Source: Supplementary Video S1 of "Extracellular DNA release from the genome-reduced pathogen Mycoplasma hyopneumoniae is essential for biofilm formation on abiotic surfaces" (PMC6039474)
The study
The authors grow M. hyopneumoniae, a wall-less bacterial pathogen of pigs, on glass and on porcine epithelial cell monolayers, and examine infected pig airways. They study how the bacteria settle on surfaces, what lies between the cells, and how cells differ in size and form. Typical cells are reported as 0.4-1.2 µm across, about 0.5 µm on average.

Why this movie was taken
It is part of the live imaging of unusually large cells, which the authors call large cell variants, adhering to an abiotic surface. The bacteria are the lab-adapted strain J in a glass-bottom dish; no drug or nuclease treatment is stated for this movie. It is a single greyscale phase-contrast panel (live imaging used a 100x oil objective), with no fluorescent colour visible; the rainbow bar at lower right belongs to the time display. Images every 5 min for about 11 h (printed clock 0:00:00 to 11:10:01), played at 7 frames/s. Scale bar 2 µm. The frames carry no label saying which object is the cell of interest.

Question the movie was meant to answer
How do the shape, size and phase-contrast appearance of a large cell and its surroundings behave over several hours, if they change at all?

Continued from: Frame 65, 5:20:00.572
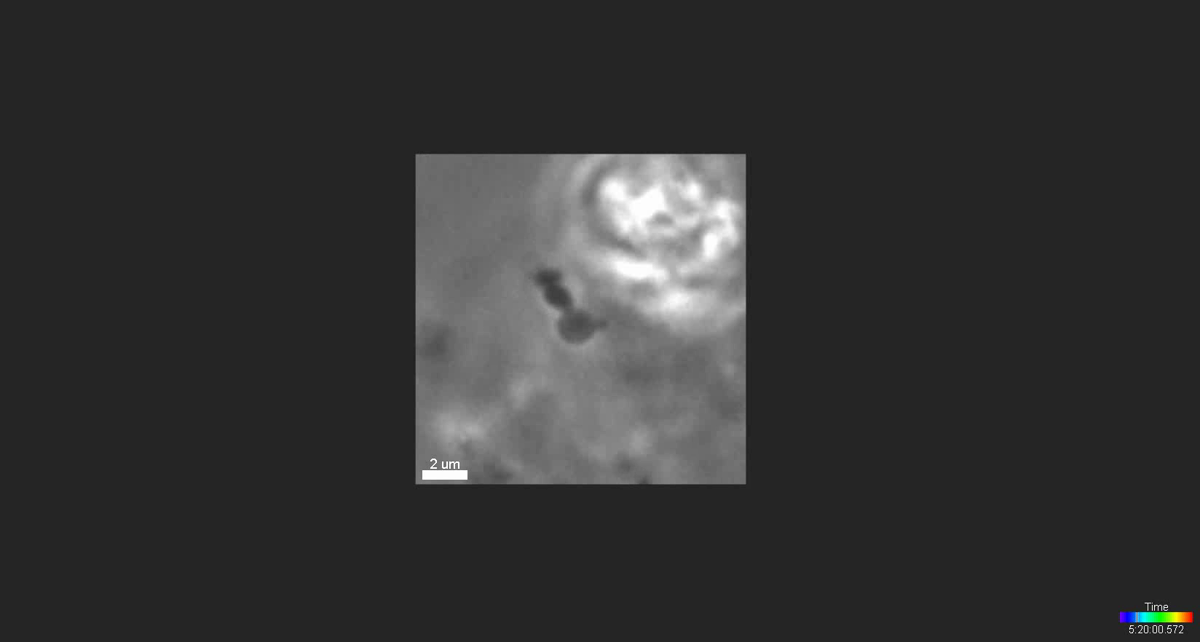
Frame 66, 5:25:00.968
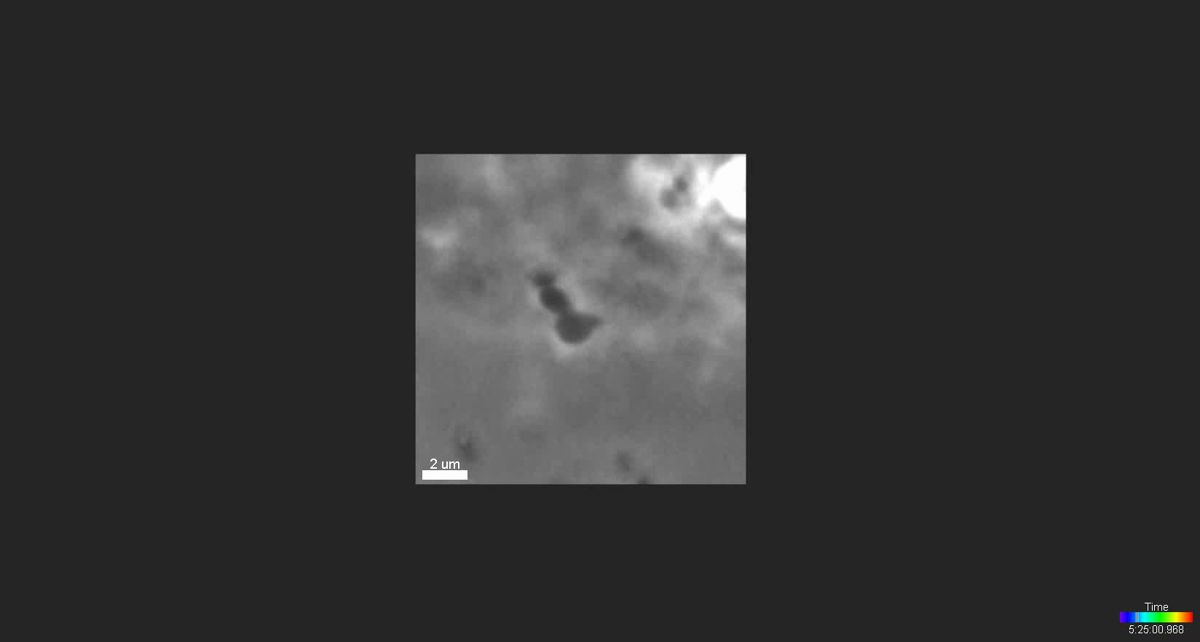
The largest unit is recovering its density while the aggregate withdraws, which argues against a lasting leak. It is still somewhat paler than the middle unit, but darker than five minutes ago relative to the medium beside it. A burst cell would not be expected to darken again. The aggregate's stray light, still crossing the field, or a brief tilt or focus change is the simplest explanation, although reversible swelling of a wall-less cell remains possible.

The thin projection has broadened at its base, restoring a wedge about 1.9 µm long. This reversal fits either a flexible membrane extension or a fixed projection turning relative to the view. The three units remain linked, with no clear lengthening or separation, and the chain keeps its place.

A two-lobed body reappears at the aggregate's edge, probably the smaller pair that it had hidden, suggesting that this attachment also survived.

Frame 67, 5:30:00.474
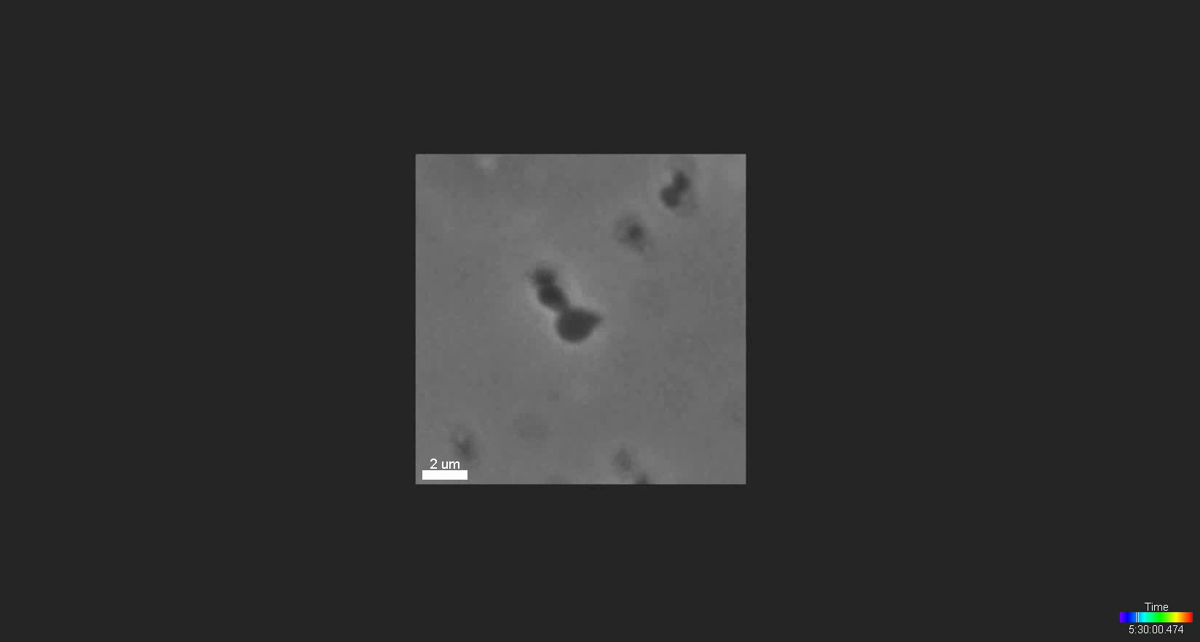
The chain comes through the second aggregate's passage attached and with all three units still linked, so its grip on the surface and its internal joints again outlast this disturbance. With the clump gone and the background even, the largest and middle units are equally phase-dark, supporting the view that the pallor at 5:20 was mainly glare or focus and not leakage. Reversible swelling is not excluded.

The largest unit is now a fuller teardrop about 2 µm long, its projection merging into a broad taper. That differs little from 5:25 and is no evidence of growth. The chain's length and angle are also nearly unchanged, and no junction has visibly narrowed. The end unit remains blurred at its edge, probably because it is tilted off the focal plane.

The smaller pair is now clearly in the place and orientation of the body glimpsed at the aggregate's edge, confirming that it stayed attached. Its diffuse, dark-cored neighbour and the faint bodies near the lower edge also persist.

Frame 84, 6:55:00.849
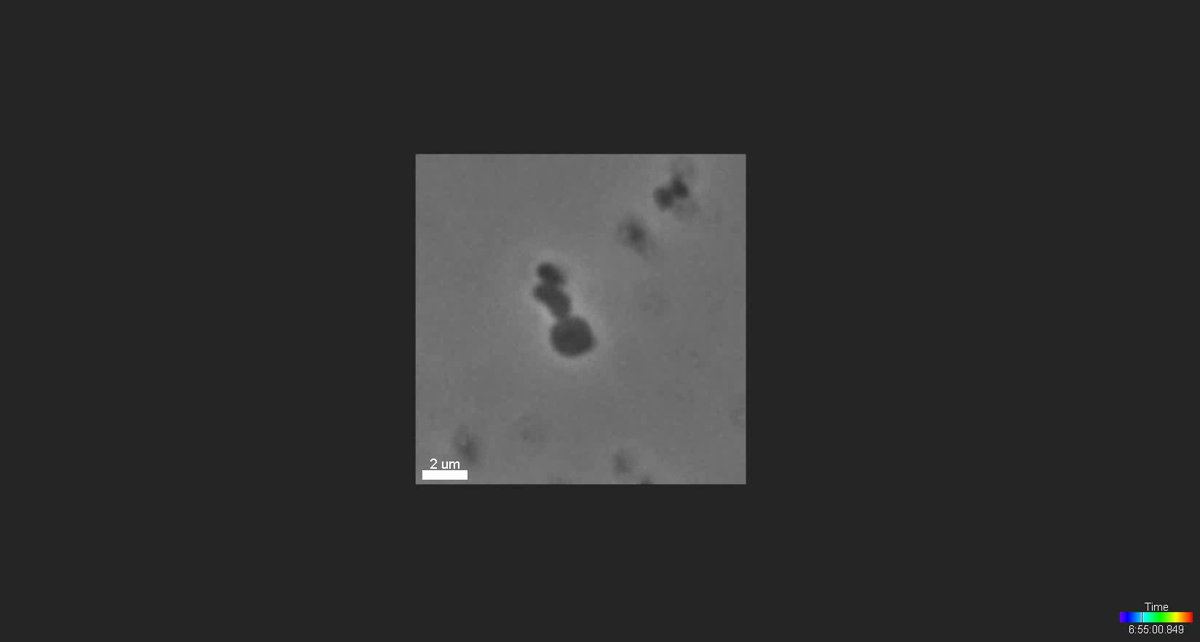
The chain is growing, the first clear lasting change since 4:00. End to end it extends from about 3.8 to 4.4 µm, its total dense area rises by nearly a third, and the largest unit widens from about 1.5 to 1.75 µm. That unit's phase density stays level although its volume would rise by about half, so water uptake alone fits poorly and new cytoplasm is probably being made. Unfolding of a cluster could lengthen the chain but would not by itself enlarge its biggest unit. The tapered, dense body nearby does not enlarge, so focus drift is an unlikely cause. The middle unit has drawn out to roughly 1.7 µm, with a side bulge and a slimmer part toward the largest unit by 6:40, so a fourth unit may be forming by constriction, or a hidden one may be coming into view as the end unit sharpens.

The largest unit's projection is narrow at 5:45, short at 6:00, clear again at 6:35 to 6:45 and little more than a corner by 6:55. A bleb that extends and retracts, or a fixed projection rotating, could each explain this. Density holds, giving no sign of leakage.

The chain has stopped swinging: since about 5:10 its direction varies by only some 15°, even as another aggregate passes at 6:25. Its outer end is probably now held by the glass as well. The smaller pair keeps its angle until 6:40, then turns slightly.

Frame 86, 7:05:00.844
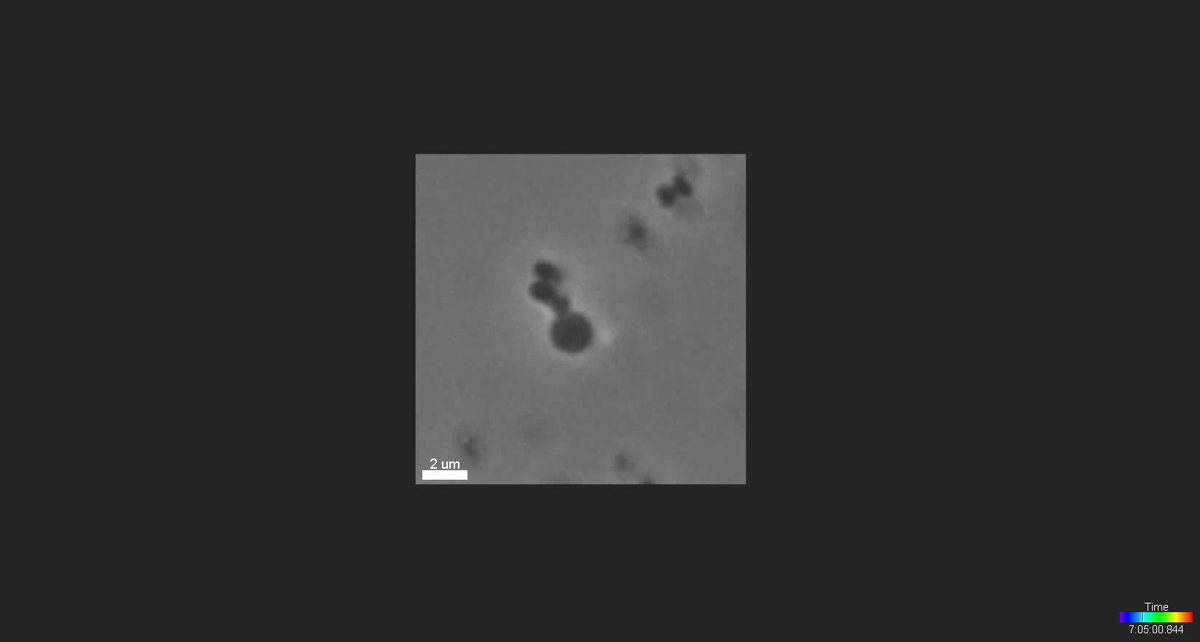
The middle of the chain is now beading into two, strengthening my suggestion that a fourth unit was forming. Its slimmer part becomes a separate knob about 0.8 µm wide between the largest unit and the bulging outer part, with a notch that is clearer at 7:00 and again at 7:05. Total length, near 4.4 µm, and dense area do not change over these ten minutes, so this step rearranges material the chain had already gained. Constriction of a wall-less cell would do this; other wall-less bacteria form linked beads in a similar way, called pearling [PMC5123018]. Rotation revealing a previously overlapped cell would look alike.

The largest unit loses its last corner and becomes an almost circular, evenly dense disc about 1.75 µm across, as expected if membrane tension rounds up an unsupported cell, although a projection turned out of view would look the same. At 7:05 a small bright spot lies just outside it, on the side where the projection had been. It could be the projection tilted out of focus, a shed vesicle or a passing particle; one image cannot show release. No link has parted.

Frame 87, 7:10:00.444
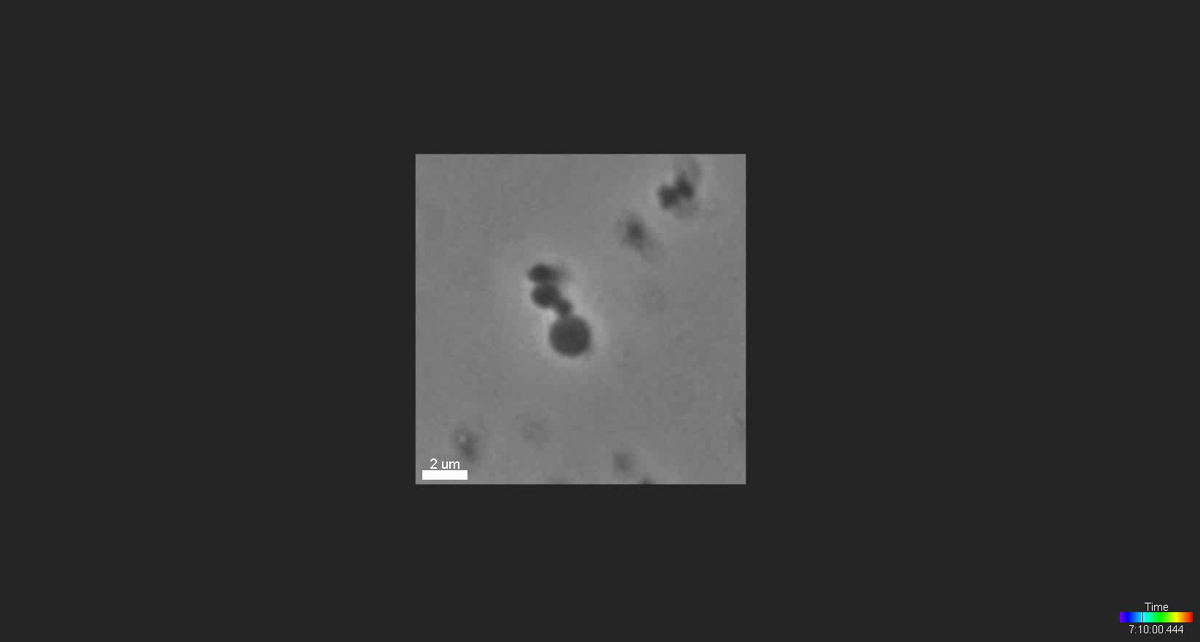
The four-part form of the chain persists into another clear image, so the small knob is probably a real unit and not a chance overlap seen at one angle. It stays about 0.8 µm wide between the largest unit and its outer neighbour, which has rounded from an oval into a disc of about 1.2 µm. Total length is about 4.5 µm with the end unit's tail, hardly changed. Rounding between constrictions, without elongation, fits surface tension beading a wall-less cell, but an oval cell turning end-on within an adhering cluster would look the same.

The end unit has swung crosswise and now has a dense part and a paler tail. The tail is probably tilted out of focus or a cell lying at another depth; thinner cytoplasm is less certain. Its junction still holds.

The largest unit remains round, dense and unchanged in size. The bright spot beside it has gone, so it was probably a passing particle or a focus effect, and nothing shows that the unit shed a vesicle. The smaller pair stays attached.

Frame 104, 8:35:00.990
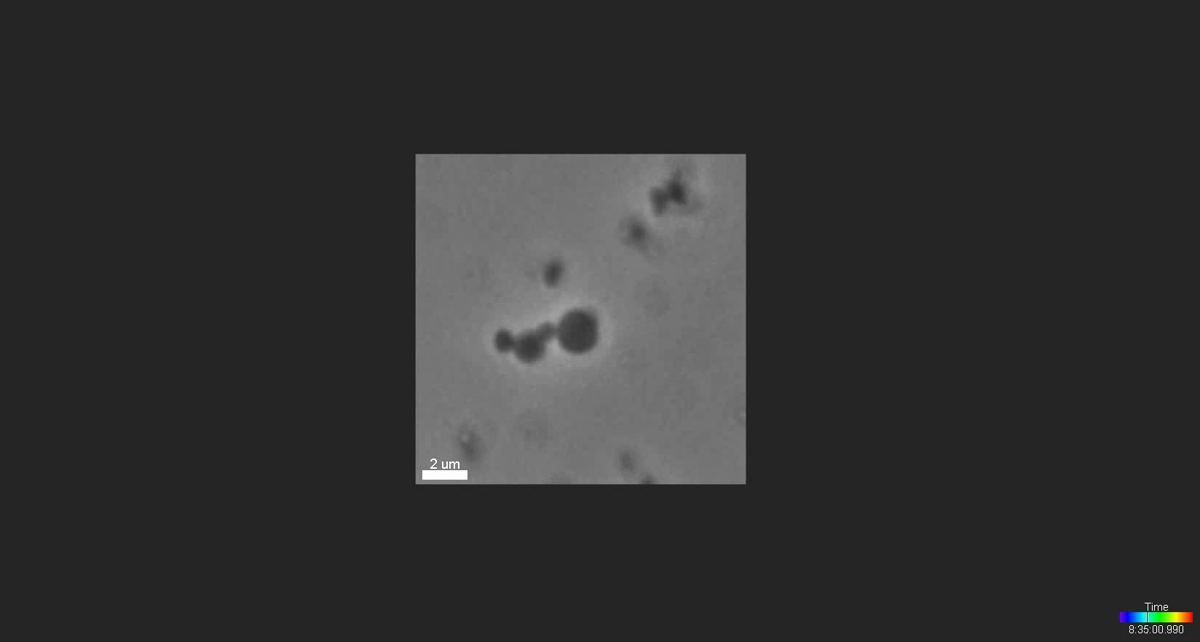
The chain's outer end has come apart, the clearest separation so far. Until 8:30 the chain keeps nearly the same direction it has held since about 5:10; the pale tail of its end unit becomes a second dense lobe by 8:20 to 8:30. By 8:35 the chain has swung roughly 75° around the largest unit, leaving one small body, about 0.8 µm wide, close to where that lobe had been. A compact end unit about 0.9 µm wide stays linked. The body left behind was probably stuck to the glass and had restrained the chain until their contact broke. This could be a daughter separating or two adhering cells parting, and a new arrival is not excluded. It makes my tilt explanation for the paler tail less likely.

The largest unit buds out and smooths over repeatedly. It is pointed at 7:35, round at 7:40, angular by 7:50, pointed at 8:05, bears two small knobs at 8:15 to 8:20, but is nearly round at 8:35. Membrane blebs extending and retracting fit this best, though knobs turning out of view remain possible; because the chain hardly rotates in the plane meanwhile, simple pivoting is a weaker explanation than before. No image shows shedding. The unit stays dense and reaches about 1.8 to 1.9 µm. The chain's dense area rises by about a tenth by 8:30 and its length reaches about 4.8 µm by 7:30, so growth continues but slows.

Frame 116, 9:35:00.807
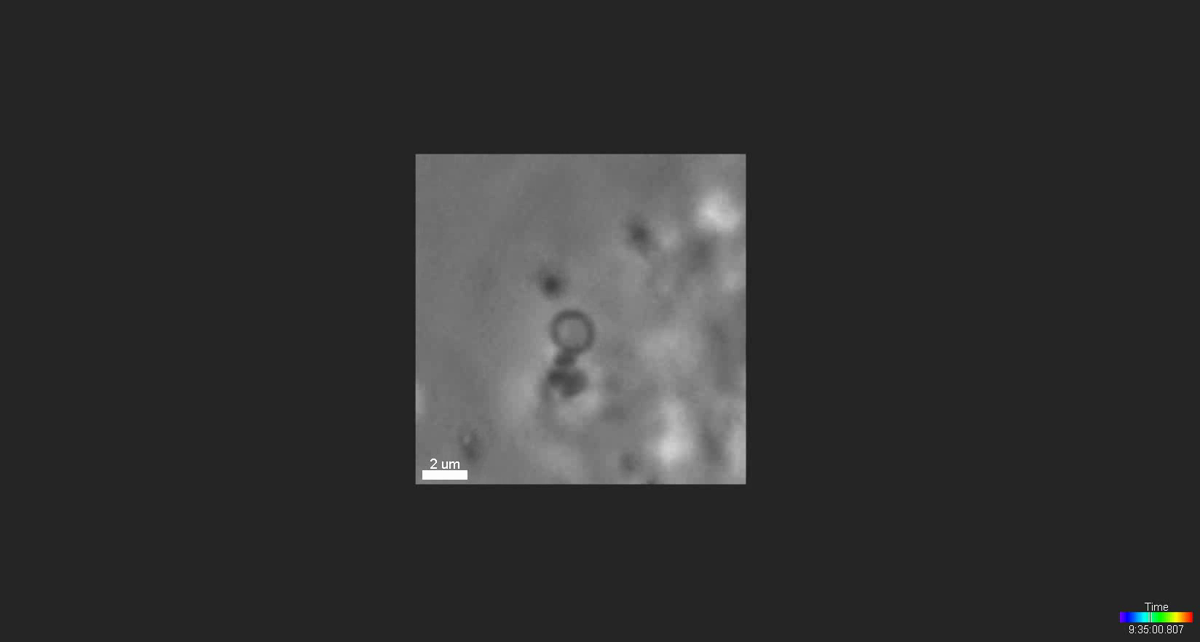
The largest unit abruptly loses most of its optical density and becomes a ghost-like ring, the strongest sign yet of failing membrane integrity. It is fully dark at 8:40, has lost about two thirds of its contrast by 8:45, shows a rim by 8:55, is a clear ring from 9:05 and is nearly as pale inside as the medium by 9:15. Unlike the 5:20 pallor, this happens on an even background before an aggregate arrives. The unit swells from about 1.9 to 2.1-2.2 µm in the same step, then settles near 2 µm while still paling. Dilution by that swelling cannot account for so large a loss. Water entry and leakage through a damaged but still closed membrane is probable; a large vacuole could look similar. No fragments or burst are seen.

The neighbouring units stay dark and even enlarge slightly through 9:30, with the end unit lengthening and becoming two-knobbed. This revives the case for separate compartments, whether adhering cells or sealed-off lobes. The ring still anchors the chain, which swings through roughly 90° by 9:35 as the aggregate passes; the swung units' pallor may be glare or tilt. The small body left behind at 8:35 does not follow, confirming it is separate.

The smaller pair has not stayed a pair: by 9:05 to 9:30 it is a branched cluster of about four knobs, so beading outgrowth is not peculiar to the large body. At 9:35 it cannot be seen beside the aggregate.

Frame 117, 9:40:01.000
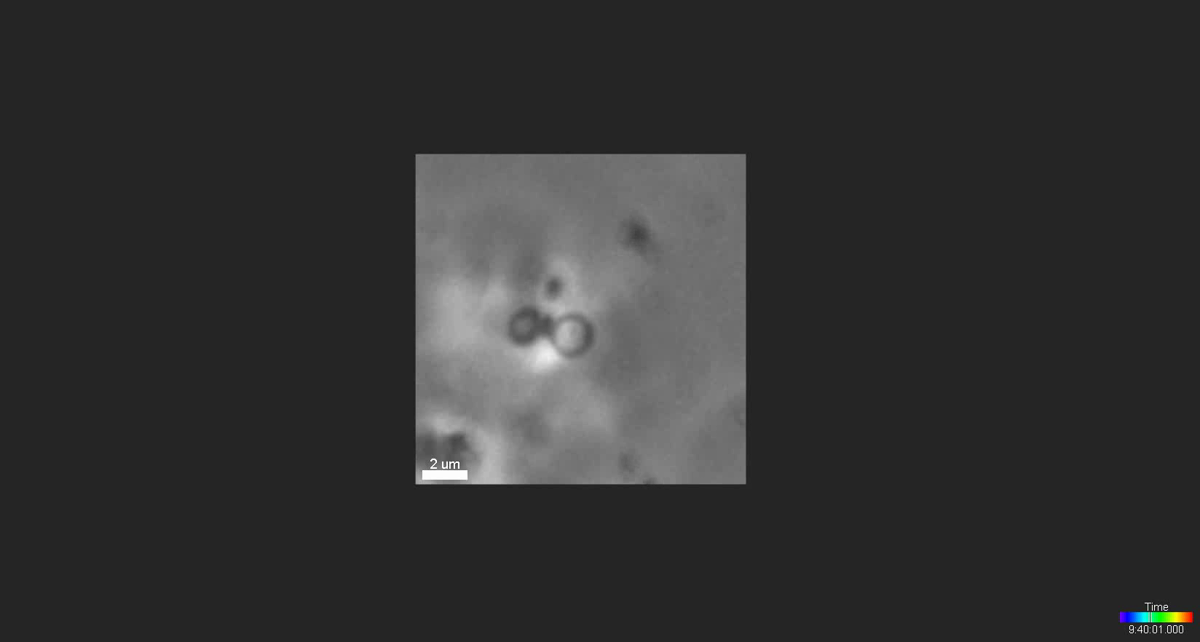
The ghost keeps its closed outline and about 2 µm width while the aggregate's glare floods this part of the field. Its interior is brighter than the surrounding medium, which must be stray light, so further loss of contents cannot be judged here. It has neither collapsed nor regained density, which weakens a brief focus effect.

The outer unit, an irregular dense clump at 9:35, now looks like a disc about 1.5 µm across with a dark rim and a paler centre. Water entry through a weakened membrane would do this, but the glare that brightens the ring is the simpler cause, so this is not yet a second ghost. The end unit is no longer distinct; it may have merged, detached or turned beneath its neighbour.

The chain swings about 100° around the ring, still joined through the small dense knob, so the link stays flexible and survives the damage. The separated small body and the tapered body stay put, but the smaller branched cluster is gone from its place, where the view is clear. It was there until 9:30, so it probably tore loose during the aggregate's passage. Its grip was weaker than that of the ring.

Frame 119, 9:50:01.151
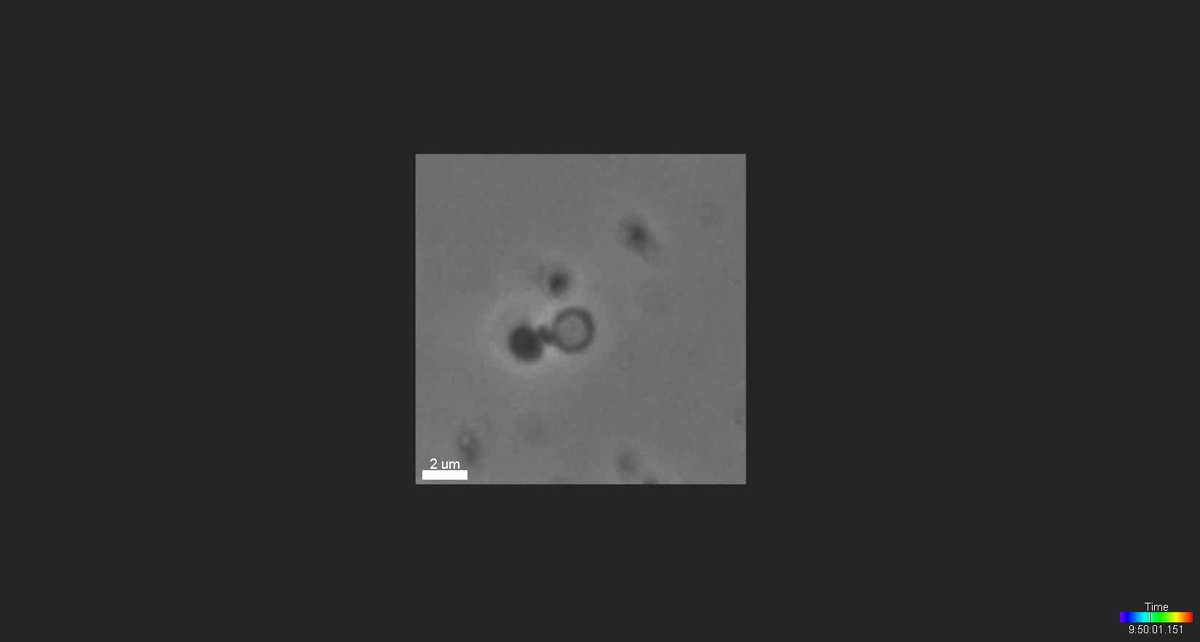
The large unit remains a ghost while its neighbour is dense. With the background even again, the outer unit is uniformly dark at 9:45 and 9:50, so its pale centre at 9:40 was glare. The large unit, in the same images, keeps a dark rim around an interior almost identical to the medium's grey, and stays about 2 µm wide. It has probably lost most of its cytoplasm while its membrane stays closed. A large vacuole pressing cytoplasm to the edge would look similar. One dense and one empty unit, joined by the small knob, argues against freely shared cytoplasm.

The end unit still cannot be resolved, and the outer unit is now about 1.5-1.75 µm across, wider than the 1.3 µm it measured before the aggregate came. Merging or stacking fits this better than loss, but neither is proven. The chain swings roughly 50° around the ring between 9:45 and 9:50 without lengthening or parting, so the damaged unit still anchors it. The separated body stays put, and the smaller cluster's place remains empty, confirming that it left.

